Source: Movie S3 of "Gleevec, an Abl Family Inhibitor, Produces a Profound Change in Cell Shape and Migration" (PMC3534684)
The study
The authors culture NBT-II cells, a rat bladder carcinoma line, on collagen-coated substrates, treat them with Gleevec (imatinib), an inhibitor of Abl family tyrosine kinases, and examine cell shape, migration, adhesion to the substrate and contractile force.

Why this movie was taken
It is part of the basic description of cells under the drug; a separate movie shows an untreated control cell. Two NBT-II cells on collagen (10 µg/ml) are filmed in 20 µM Gleevec. According to the methods, cells were generally incubated with the drug for 30 min before imaging and kept in it during imaging, so 00:00 on the clock is probably not the moment of drug addition. Single panel, time-lapse differential interference contrast (DIC), 60× objective; no fluorescent marker, grey shading reflects optical relief. One frame every 10 s for 10 min; the printed clock reads min:s. No scale bar is visible in the frames seen.

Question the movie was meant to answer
What shape do cells in Gleevec have, what do their edges look like, and how, if at all, do their shape and position change over time?

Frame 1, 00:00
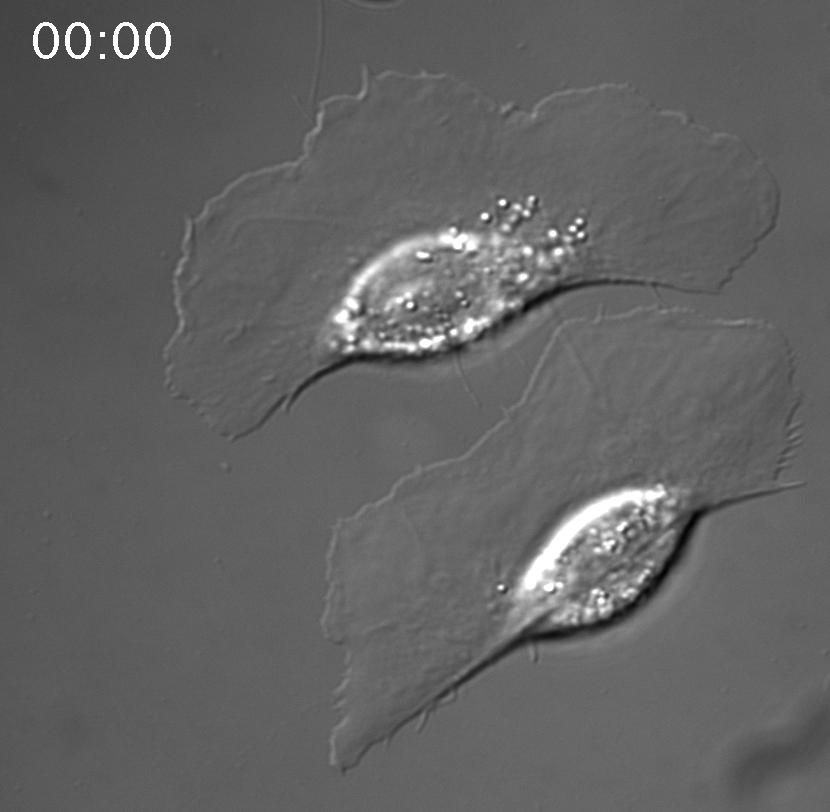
Each of these two bladder carcinoma cells looks polarized for crawling, with a broad, thin lamella on one side and the thick cell body, holding the nucleus and refractile granules (probably vesicles or lipid droplets), set against the opposite edge. In crawling epithelial cells generally, actin polymerization pushes the front outward, integrin adhesions grip the collagen, and myosin II contraction pulls the rear in as its adhesions release. Abl family kinases signal to both actin assembly and adhesion turnover, so inhibiting them with Gleevec could alter any of these steps. The movie asks what shape and motion result.

The cells have probably been in drug for about half an hour, and they are well spread. Both resemble the fan or crescent of a fish keratocyte. Their free margins are thin and finely ruffled, with shallow lobes, a notch in one cell and a few short spikes. Their rear edges are smooth, and concave beside the cell body in one cell, which suggests a contractile actin bundle under tension between the two rear corners. Fine fibres trailing from these edges are probably retraction fibres, hinting at earlier forward movement. One cell's front faces its neighbour's rear across a narrow gap. A single frame cannot show whether either is migrating, or that the drug caused this shape.

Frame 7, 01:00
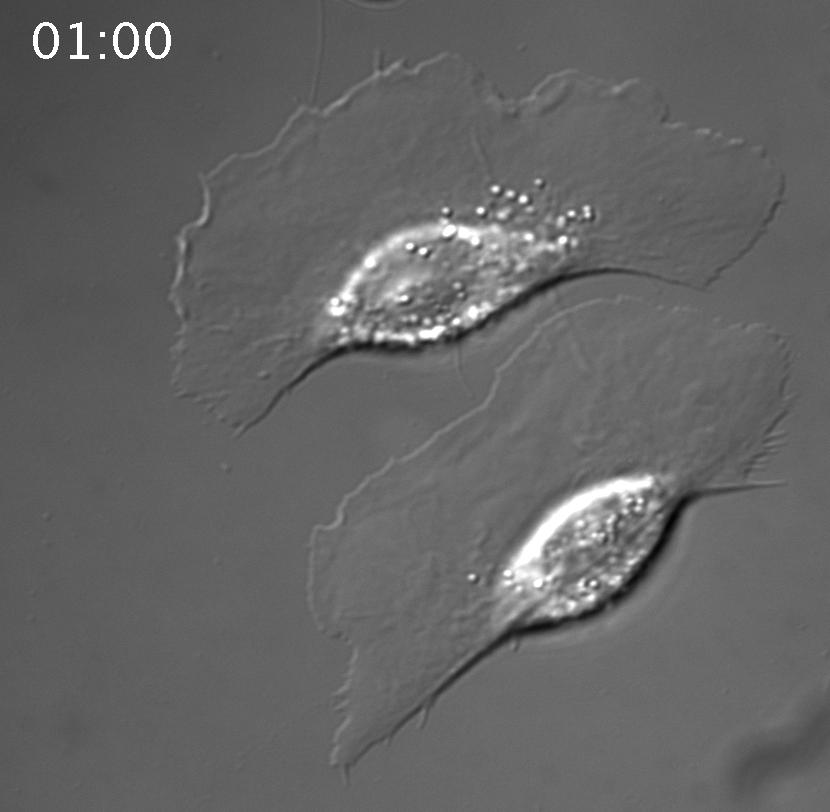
Both cells are crawling, each in the direction of its broad lamella, so the front-rear polarity inferred earlier was right. Over one minute each front gains new ground while the cell body and rear edge follow, and debris on the substrate stays put, so this is real locomotion. The fan shape is largely kept, which implies that protrusion and rear retraction are nearly balanced, as in keratocytes. Actin assembly and adhesion release therefore still work in Gleevec.

The balance is local. The upper cell fills in a recess on one shoulder of its front, but its notch hardly advances, perhaps because protrusion is weak or held back there. The lower cell smooths the angular front facing its neighbour and bulges at one side. One of its rear corners shortens inward while the opposite corner stays anchored, probably by adhesions that have not yet released. The upper cell's rear recedes as its neighbour approaches, so the gap stays open without visible contact.

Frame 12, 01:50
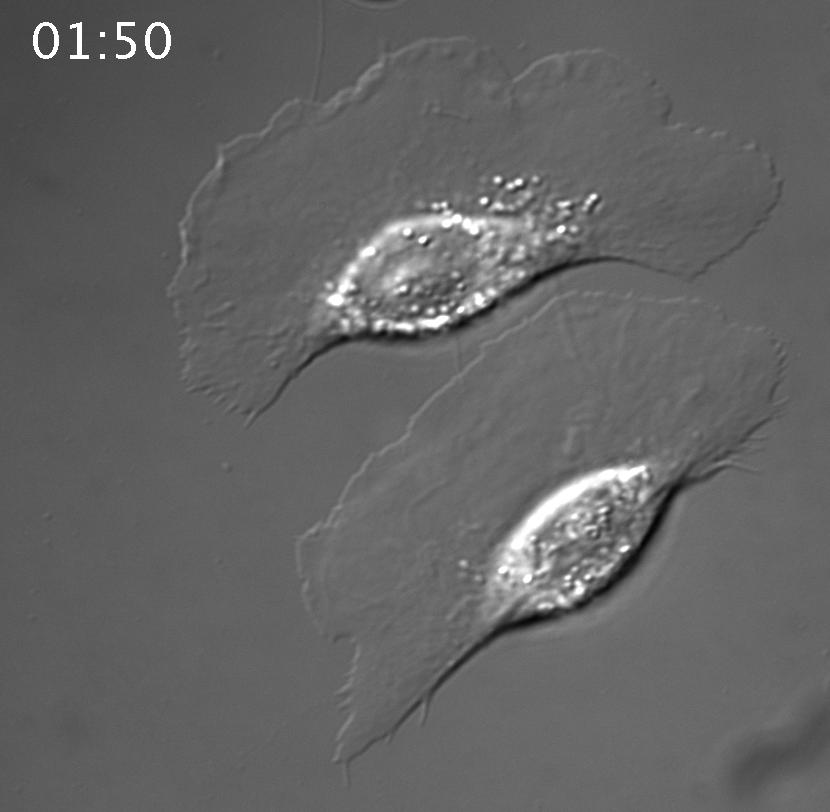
Both cells keep crawling without losing their fans, and the lower cell now gains most ground where it lagged: the slanted, slightly hollow stretch of its front advances until the margin is almost straight, while the part closest to its neighbour barely moves. Membrane tension, or even lateral spread of actin assembly, could smooth a front this way. That front also appears to run over the tip of a retraction fibre left by the upper cell, yet it does not recoil, and the gap between the cell margins stays open.

The lower cell's shortening rear corner draws in its long spike, leaving fine fibres, as expected when adhesions let go under tension; the opposite corner still holds.

In the upper cell, the notch now moves forward about as far as the lobes beside it, so the earlier idea of weak protrusion there no longer fits. Its flanks gain little, while the body and rear edge keep pace with the front.

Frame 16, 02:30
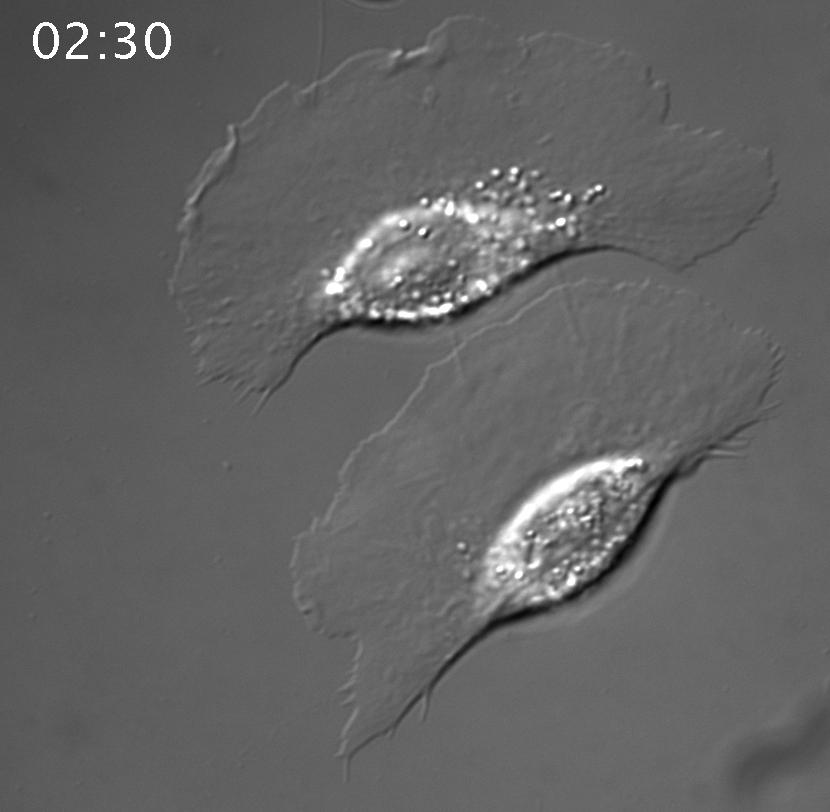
The upper cell now closes its frontal notch: protrusion inside the recess outruns the lobes on either side until only a shallow nick remains, so its front broadens into one arc. Actin assembly probably remains vigorous there, with membrane spreading between the lobes.

The same front also folds. Two thick ruffles rise along its margin, one beside the leading lobe and one on the flank. The margin there stalls or draws back slightly while neighbouring stretches advance, as when a lamellipodium fails to adhere, lifts and folds backward. Whether Gleevec promotes this cannot be judged here. Below the ruffled flank, the rear corner pulls inward, leaving fine fibres, while nucleus and rear edge keep pace with the front.

The lower cell keeps gaining most along its slanted front, which now lies over the neighbour's retraction fibre without recoiling. Its long rear corner barely shifts, so adhesions there still hold as the body moves on. The gap stays open because the upper cell's rear recedes about as fast as this front approaches.

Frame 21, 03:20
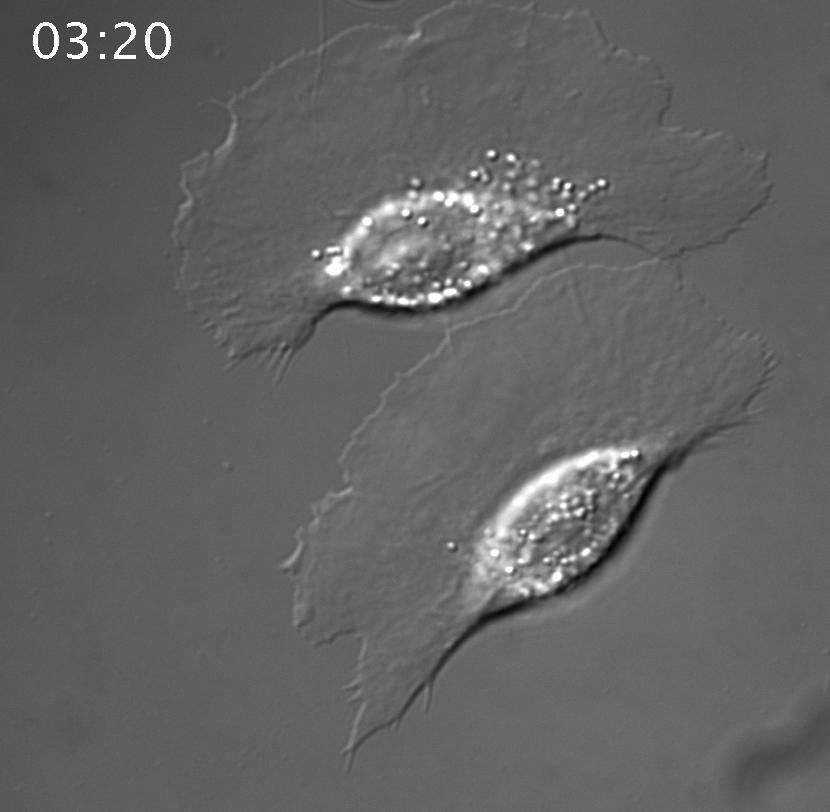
The two cells now meet, ending the open gap: the lower cell's front reaches the trailing corner of the upper cell's side lobe, although the space below the upper cell's body remains clear. That lobe's trailing edge draws forward about as fast as the rear beside the body, while its leading margin gains nothing, so the lobe is narrowing. The follower catches up there first because its own shoulder protrudes faster than the lobe recedes. DIC cannot show whether the margins touch or overlap, and no recoil, as in contact inhibition, is visible yet.

The upper cell's two folds diverge. The one beside the leading lobe shrinks as the margin advances again, whereas the flank fold persists in an indentation, consistent with failed adhesion there. The rear corner below keeps pulling inward, narrowing that side.

The lower cell's slanted front still advances but becomes scalloped, with a small kink at the retraction fibre, and its outer lobe develops a curled fold. Its long rear corner hardly moves.

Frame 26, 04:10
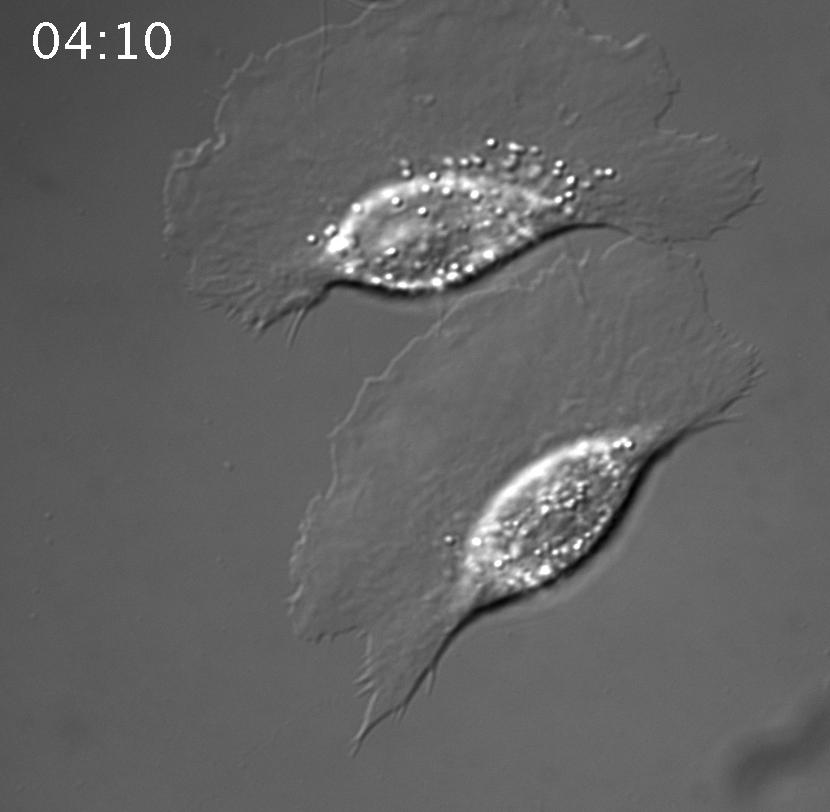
Contact with the neighbour stops neither cell as a whole, but the follower's front falters close to the contact. At the side lobe the lower cell's front stays against the neighbour and moves forward as that lobe's trailing edge draws in, so pursuit and rear retraction remain matched there. In the recess beside it, from about 03:50, the smooth margin breaks into short steps and small curls. One stretch stops gaining ground while the leader's rear keeps receding, so the gap at that place begins to widen. This suggests local loss of adhesion or protrusion, perhaps from touching the neighbour or crossing its retraction fibres. There is no general recoil, and the slanted front farther away keeps advancing.

Folding proves transient in places: the lower cell's curled fold flattens as that margin pulls back slightly, while a new fold appears on the upper cell's opposite front shoulder as it advances. The flank fold persists along the side lobe's leading edge.

The upper cell's fibre-bearing rear corner keeps retracting. The lower cell's long corner, previously almost fixed, shortens slightly, probably as its tip adhesions begin yielding to tension.

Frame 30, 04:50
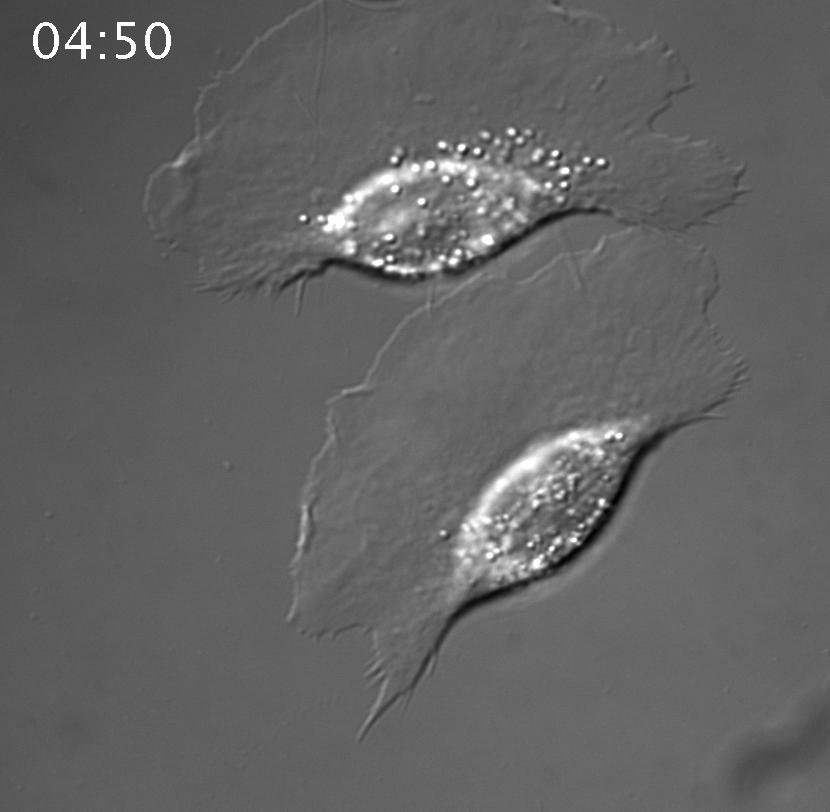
The lower cell's front now behaves differently along the neighbour's rear. Beside the upper cell's body it runs right up to the rear edge, so the two come close at a second place, although DIC cannot show whether it touches or slips beneath. Between there and the side lobe, the front in the recess almost stops while the leader's rear keeps receding, so that gap widens by up to about half. The curls near the first contact merge into a longer ridge, probably lifted or folded membrane. A local stall of this kind could be a mild, restricted contact inhibition, or simply poor adhesion. The cell as a whole neither recoils nor turns back.

The lower cell's free front advances unevenly around a nearly stationary pleat. A thicker ruffle builds along its outer margin, which gains almost nothing, consistent with protrusion that fails to adhere. Its long rear corner shortens only slightly.

The upper cell fills the indentation beside its flank fold and extends a rounded lobe outward, with the fold now lying within it. Meanwhile its fibre-bearing rear corner draws in sharply, so adhesion release and contraction remain effective in Gleevec.

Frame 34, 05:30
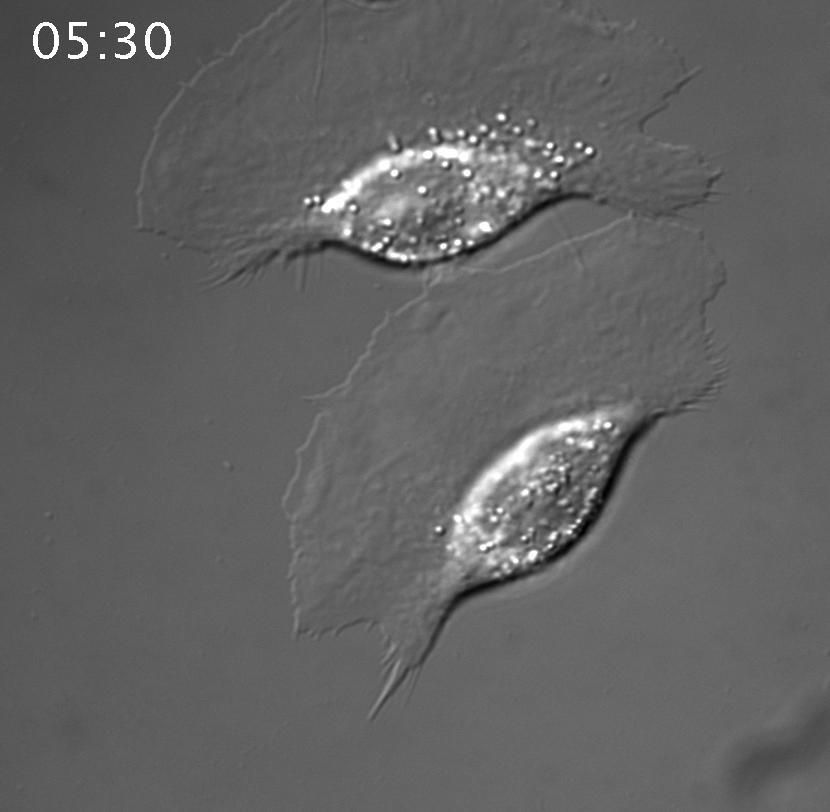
Both cells now convert folded, stalled margin into spread lamella, so the folds are episodes in an edge cycle and do not permanently stop protrusion. The upper cell's flank fold disappears as its rounded lobe spreads into one smooth arc. The lower cell's thick outer ruffle thins as the margin above it resumes advancing, probably because new adhesions now hold it; farther toward the rear, that margin hardly moves. Its pleat is drawn into a thin spike, perhaps by a small bundle of actin.

The lower cell's scalloped front beneath its neighbour, stalled during the previous interval, straightens into a ridge and advances again at close to the pace of the receding rear edge. The widened gap in the recess therefore grows only a little, and beside the body folded membrane still reaches the neighbour's rear edge. The stall was local and lasted about a minute. Membrane tension or reorganized actin could straighten the front.

The lower cell's long rear corner shortens more clearly now, and its opposite corner draws in as the body moves forward. The upper cell's side lobe also pulls inward, while its fibre-bearing corner slows. Adhesion release is therefore staggered between sites, yet each cell keeps its fan shape.

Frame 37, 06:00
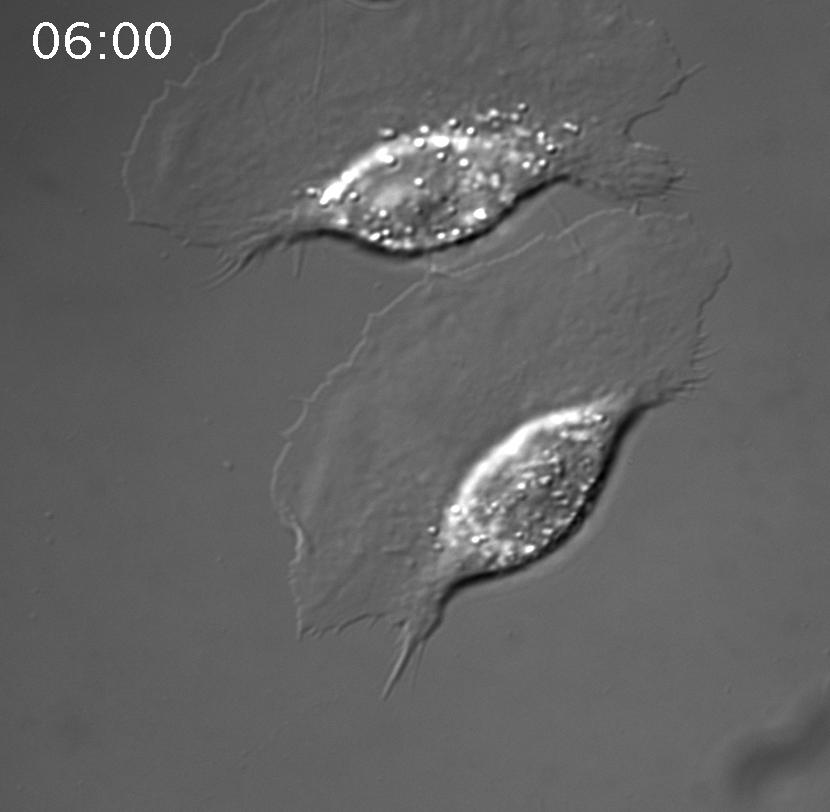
The upper cell's side lobe now releases quickly: its fibre-fringed tip draws in toward the body, while the pointed corner just ahead of it stays fixed, so the notch between them deepens. Adhesions probably fail at the lobe tip but hold at the point. The opposite fibre-bearing corner barely moves, although the margin above it keeps spreading outward.

This withdrawal leaves more of the lower cell's leading shoulder clear, and it bulges slightly outward. Beside the upper cell's body, however, the rear edge recedes faster than the lower cell's front advances, so a narrow space reopens, apparently spanned by a fine fibre. The follower lags without clear recoil, so the close match seen earlier was temporary.

Along its free front, the lower cell absorbs the spike as lamella fills in around it. A new ruffle rises farther back, where the margin stays stalled. That supports a repeating edge cycle. Both its rear corners keep shortening, the long one narrowing at its base as the body advances.

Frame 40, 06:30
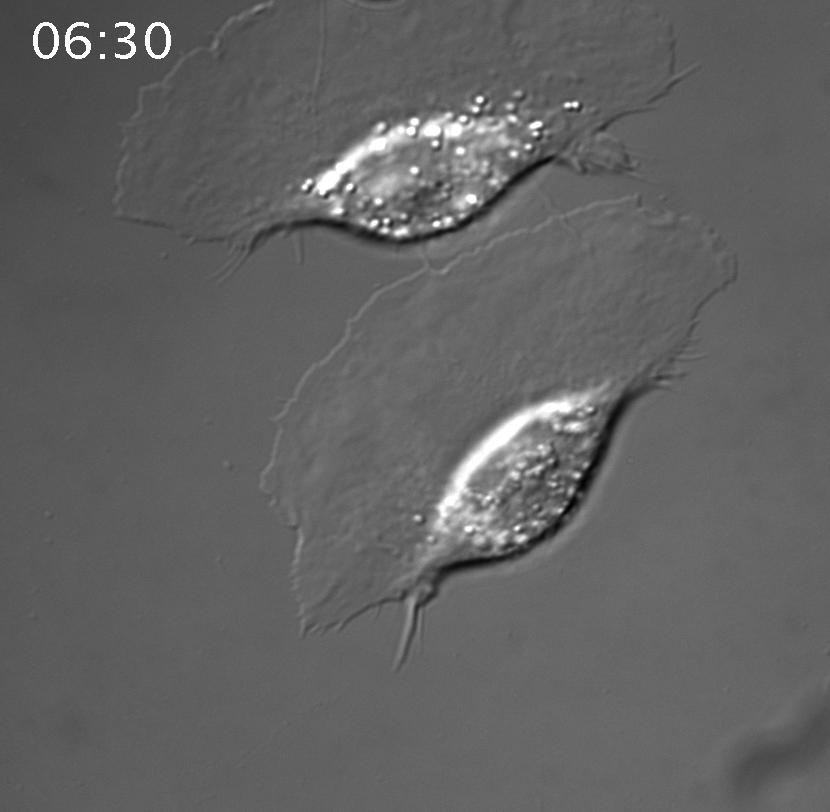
The upper cell's side lobe collapses to a short, wrinkled stub beside the body, while the pointed corner ahead of it stays put. Adhesions under the lobe have probably given way, letting tension pull it in, whereas those at the point still hold. This withdrawal opens a small gap at the site of first contact, so the two margins separate mainly because the leader's rear retracts. As they part, a short stretch of the follower's margin beside its contact peg curls back slightly, but the cell does not recoil.

Beneath the neighbour's body the gap widens too. The follower's front is almost stationary where a fine fibre from the body meets it and the margin stays kinked, perhaps because the fibre restrains protrusion there. On the side toward the withdrawing lobe, that front gains slightly and its step joins into a continuous edge.

The lower cell's body now speeds up, covering ground about 60% faster than in the first five minutes, although its long rear corner is still attached and only shortening. The fibre-fringed opposite edge draws in as the body follows. The free front smooths and advances, and the ruffle farther back flattens with little gain there, so folding can resolve without immediate spreading.

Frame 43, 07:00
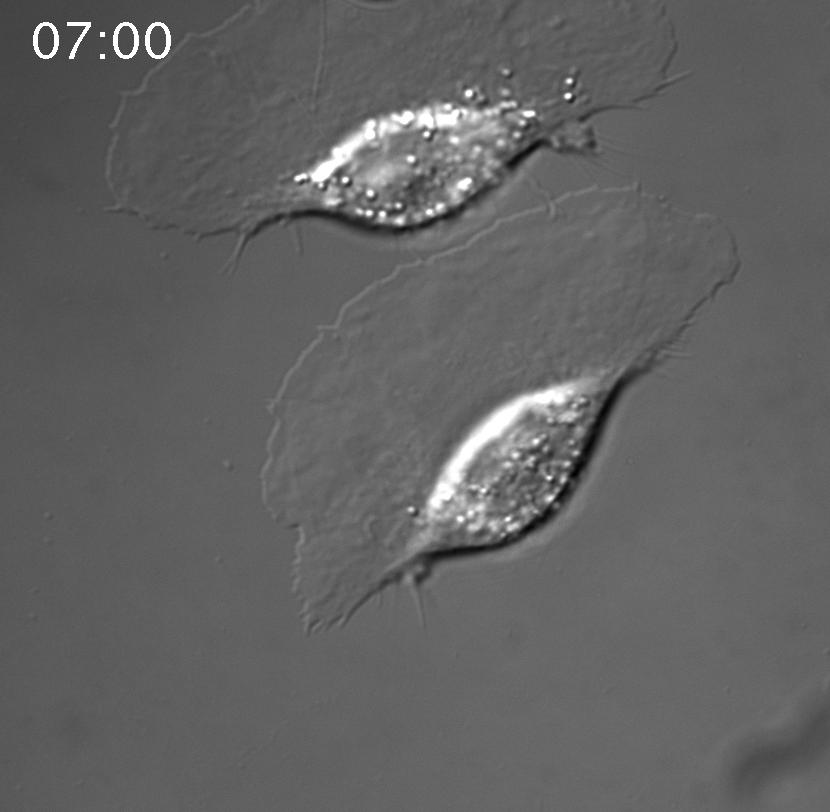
The lower cell's long rear corner finally lets go. Its thick tail hardly changes for the first ten seconds, then collapses within the next ten to a small stub beside the body, leaving a fine fibre behind. Slow shortening followed by abrupt recoil suggests that a few remaining adhesions were holding against myosin-driven tension until they failed together, so Gleevec does not block this release. The body moves no faster afterwards than in the half minute before, so this thin tail was probably not what limited its speed. The neighbouring outer corner starts to draw in, narrowing that flank.

The follower's front beneath its neighbour advances again and its kink nearly fills in. Any restraint by the fine fibre was therefore brief or weak, and the gap stops widening because leader and follower move at similar rates. Farther along the free margin, a locally faster stretch creates a small step, while the outer flank still stalls.

The upper cell's lobe stub shrinks further, trailing fibres, and its pointed corner also begins to retract slightly while the opposite lamella spreads outward.

